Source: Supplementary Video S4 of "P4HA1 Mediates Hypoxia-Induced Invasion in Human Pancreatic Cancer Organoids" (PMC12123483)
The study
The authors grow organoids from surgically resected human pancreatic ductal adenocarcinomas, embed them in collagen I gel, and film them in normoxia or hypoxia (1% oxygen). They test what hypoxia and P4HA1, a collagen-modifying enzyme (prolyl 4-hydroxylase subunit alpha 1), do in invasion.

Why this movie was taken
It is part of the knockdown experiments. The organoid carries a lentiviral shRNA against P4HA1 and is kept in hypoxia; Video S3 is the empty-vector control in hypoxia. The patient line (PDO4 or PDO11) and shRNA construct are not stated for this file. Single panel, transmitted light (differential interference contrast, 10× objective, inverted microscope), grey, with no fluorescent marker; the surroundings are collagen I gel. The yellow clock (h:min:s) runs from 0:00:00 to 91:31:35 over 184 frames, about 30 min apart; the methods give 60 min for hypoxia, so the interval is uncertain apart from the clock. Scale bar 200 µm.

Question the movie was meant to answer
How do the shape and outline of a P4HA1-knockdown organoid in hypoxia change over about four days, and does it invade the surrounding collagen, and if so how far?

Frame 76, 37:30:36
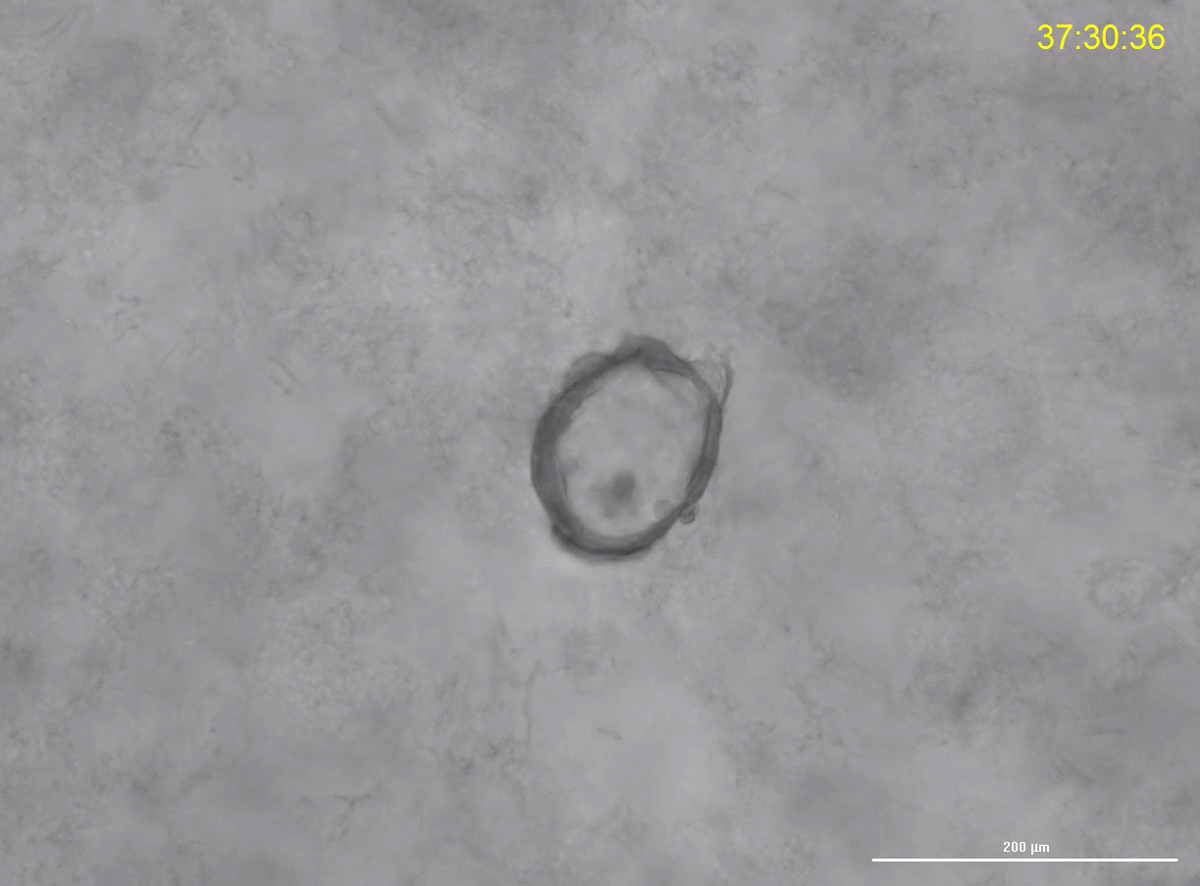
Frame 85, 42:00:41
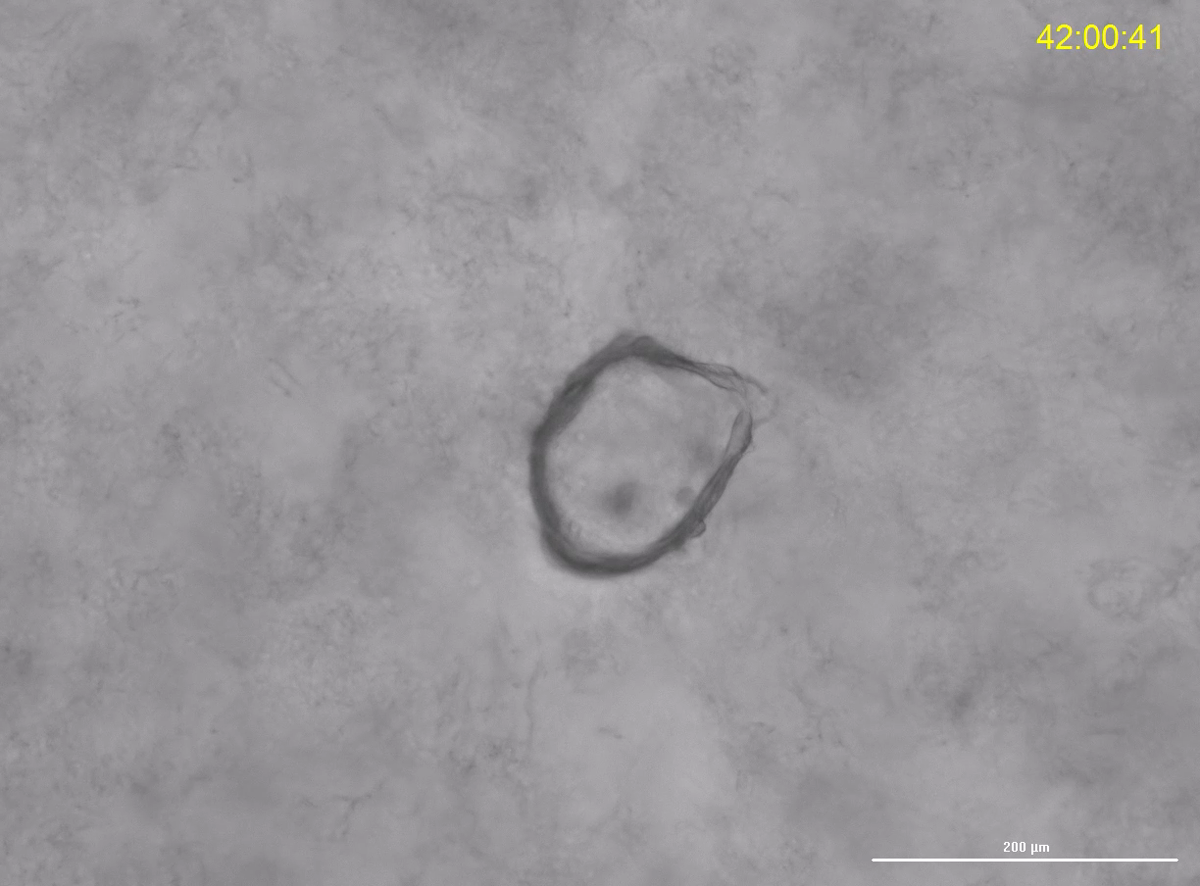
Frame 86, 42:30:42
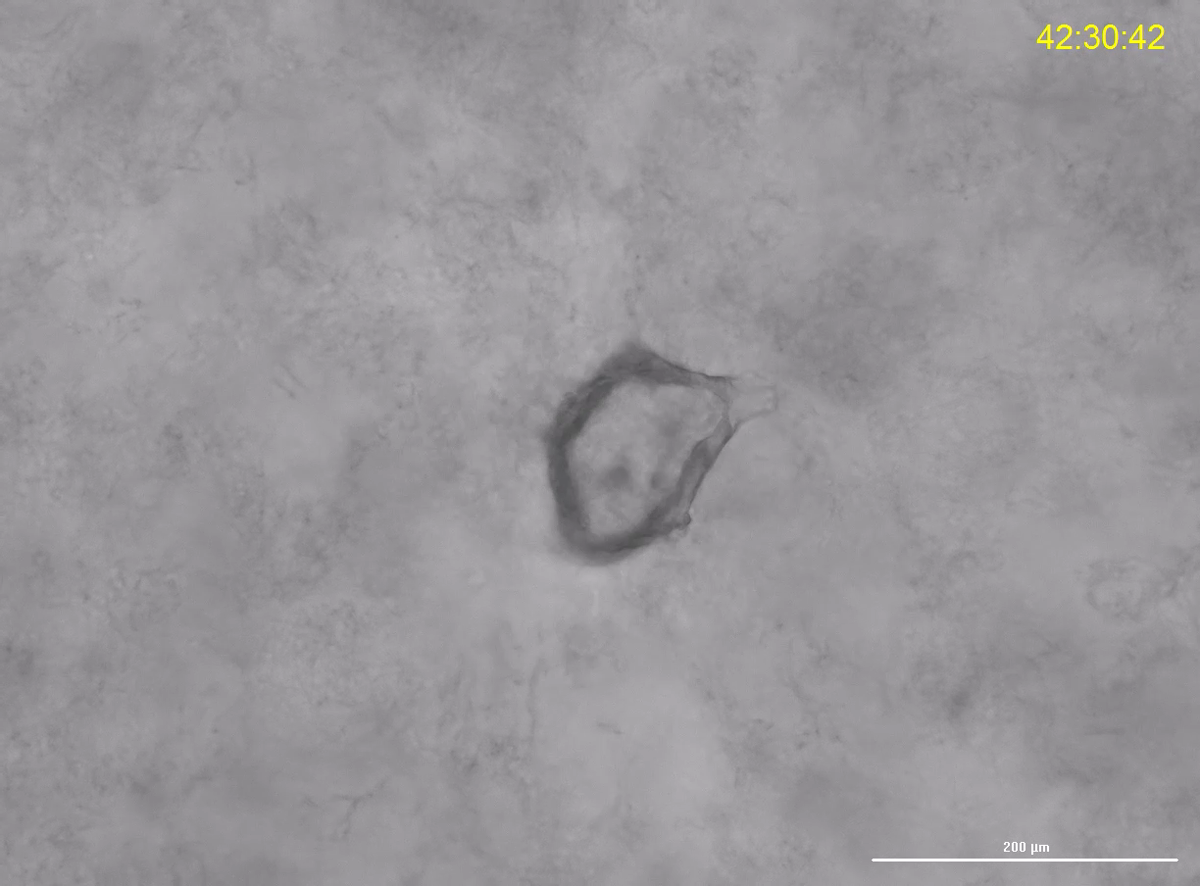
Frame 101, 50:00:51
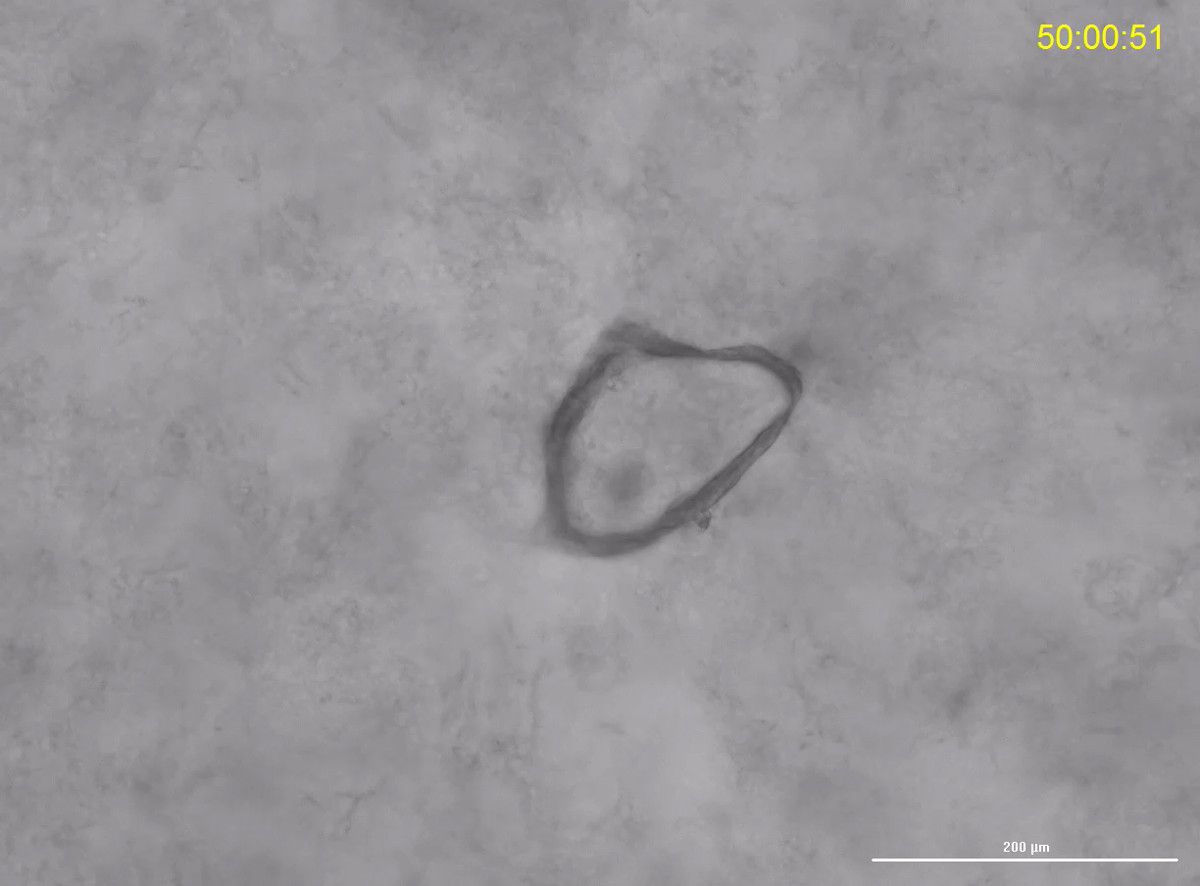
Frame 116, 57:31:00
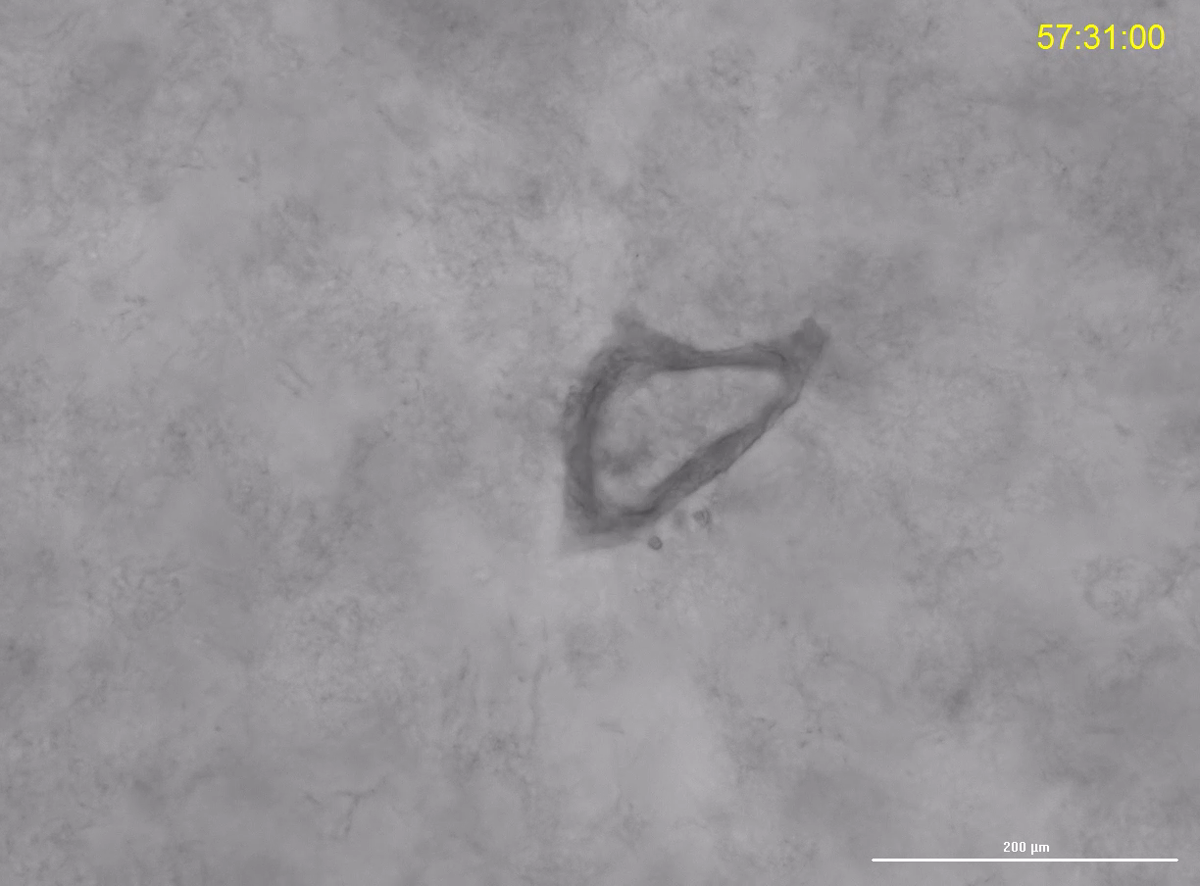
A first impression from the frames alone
The clear outgrowth may be a pressure-inflated pouch that becomes lumen, rather than a solid invading protrusion. The outgrowth at frames 79, 86 and 89 is optically clear with a thin rim, unlike the dark wall, and only a faint boundary separates it from the lumen. By frames 95-101 the lumen occupies its base and a continuous dark wall surrounds the new corner, while the opposite wall hardly moves. This could be a thinned cell, bleb or fluid pouch bulging through a weak patch, which epithelium later lines. Luminal pressure plus one anchored tip would then extend the duct cavity into collagen, a hydraulic and collective route different from strand invasion. Against a pure pressure pouch, the clear extension stays out after the cyst collapses at frame 86.

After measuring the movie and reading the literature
See-through cell sheet precedes an advancing cyst cavity
In one tumour cyst filmed in collagen, a see-through outgrowth that had been read as a pressure pouch looks more like a thin, pleated sheet of cells that darkens into wall before the cavity moves up behind it, though no label shows what is inside it.

A human pancreatic tumour cyst in collagen puts out a pale, thin-rimmed extension at its upper right corner, and hours later the cavity occupies that ground. The first reader asked whether it was a pouch blown out by luminal pressure. The sequence is there, in one event in one organoid. The pouch reading fits poorly, but what the pale region contains is untested: there is no membrane label, luminal dye or change of pressure.

What is seen. The extension has straight sides, pleats and ragged, forked edges, like a spreading cell margin. An early spike points up; the extension that matters, from frame 83, points right and is out before the cyst collapses. Hull area then falls by 26-33%. The pale region keeps its length, 22-38 µm in frames 84-90, with a boundary to the lumen; a pouch open to the lumen should empty. The tip is not immovable: it retreats 7 µm by frame 88, nearly as far as the inner boundary. The region starts slightly darker than the collagen it replaced (-6 grey levels at frame 86, controls about ±1) and reaches -48 by frame 94. It becomes wall before the cavity takes its place.

The gel gives mixed evidence. Collagen east of the tip moved about 5 µm closer between frames 90 and 94 while the cyst re-inflated, which pushing alone does not predict. But gel moved inward all round the cyst, and the patch nearest the corner moved slightly outward, with a poor match. Pulling by this protrusion is therefore an inference, not a result.

Other movies agree in part. Similar pale extensions appear in 3 of 5 (S2, S3, S6). In S6 one ends joined only by a thread, so a clear look does not need luminal fluid. The same order, sheet then lumen, is loosely present in 1 of 5 (S3), and S3 also shows a cavity corner bulging with no clear stage.

What moves the lumen is open. It advanced 9 µm with no net gain in area, then 18 µm as the cyst re-inflated. Pressure may help at that second step. A repeating ratchet is not supported: a later outgrowth at this corner stayed outside the lumen to the end.

The paper scores outline shape and describes leading cells; its sections of other organoids show cellular corner protrusions. The nearest paper, PMC9445099, already reports tip cells first, gel contraction and lumen later; collapse cycles are also known. What remains is the advance of an existing cavity behind a pale sheet, once.

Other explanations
1. Pressure-inflated fluid pouch or weak patch (about 10%). For: pale, thin rim, later overtaken by lumen, rim retreats about as far as the inner boundary by f88. Against: angular and pleated, keeps its length through the collapse, boundary to the lumen, darkens first. A sealed or one-way pouch is not excluded.
2. Large cellular bleb (about 5%). For: pale, thin rim. Against: straight and forked edges, lasts hours.
3. Wall lying face-on or tilted out of the focal plane (about 8%). For: the lumen floor darkens after collapse. Against: sharp rim over pixels that were collagen.
4. Gap torn or pulled in the gel (about 2%). Against: later continuous with wall.
MIXED ROUTE (within the best explanation, about 25%): cells hold the tip and re-inflation fills the corner behind it. For: the larger lumen advance, 76.8 to 95.1 µm, falls in f90-93 as hull area rises from 12,987 to 16,973 µm²; S3 f81-85 bulges. Against: the first 9 µm (f86-90) comes with no net gain in area (13,515 to 12,987 µm²), and later outgrowths at this corner are not taken over by the lumen (see novel case).

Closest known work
NEAREST: PMC9445099 (opened, passages). Mouse PDAC organoids in collagen: protrusive tip cells lead, organoids contract the gel, lumens form later. Same: tip first, lumen later, gel pulled. Different: solid branches with new microlumens over days. What is left as new: an existing cyst cavity moving up behind a pale sheet within hours, across a collapse and re-inflation, seen once.
PMC7903752 (opened, passages): pancreas-derived organoids inflate and suddenly collapse. Same: collapse and re-inflation. Different: no collagen I invasion in passages read.
PMC13571819 (opened, passages): review of lumen pressure and burst-heal cycles; general background.
PMC11841990 (opened, passages): endothelial tip cells use water inflow with actin; similar idea, different tissue, pressure within cells.
PMC10104894 (opened, passages): human PDAC organoids, invasion patterns; no lumen dynamics in passages read.
PMC12807866, PMC11269295 (not opened; search abstracts only): lumen pressure and lumen formation in pancreatic organoids.

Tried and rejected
Filled-contour area rejected for f85 and f87-92 (open contour), replaced by convex-hull area, which includes dark protrusion. Brightness and texture rejected as proof of contents. Stage drift rejected for the gel motion because opposite sides converge. Shifts at the 9.2 µm search limit were not used: east patch from f98, north-east patch from f101, south patch at f94. My first version said the tip stays put and that the nearest patch reached the limit; both were wrong and are corrected. A repeating ratchet was dropped. Knockdown effect cannot be judged from one organoid per condition. No further test could be run: the call limit is reached.

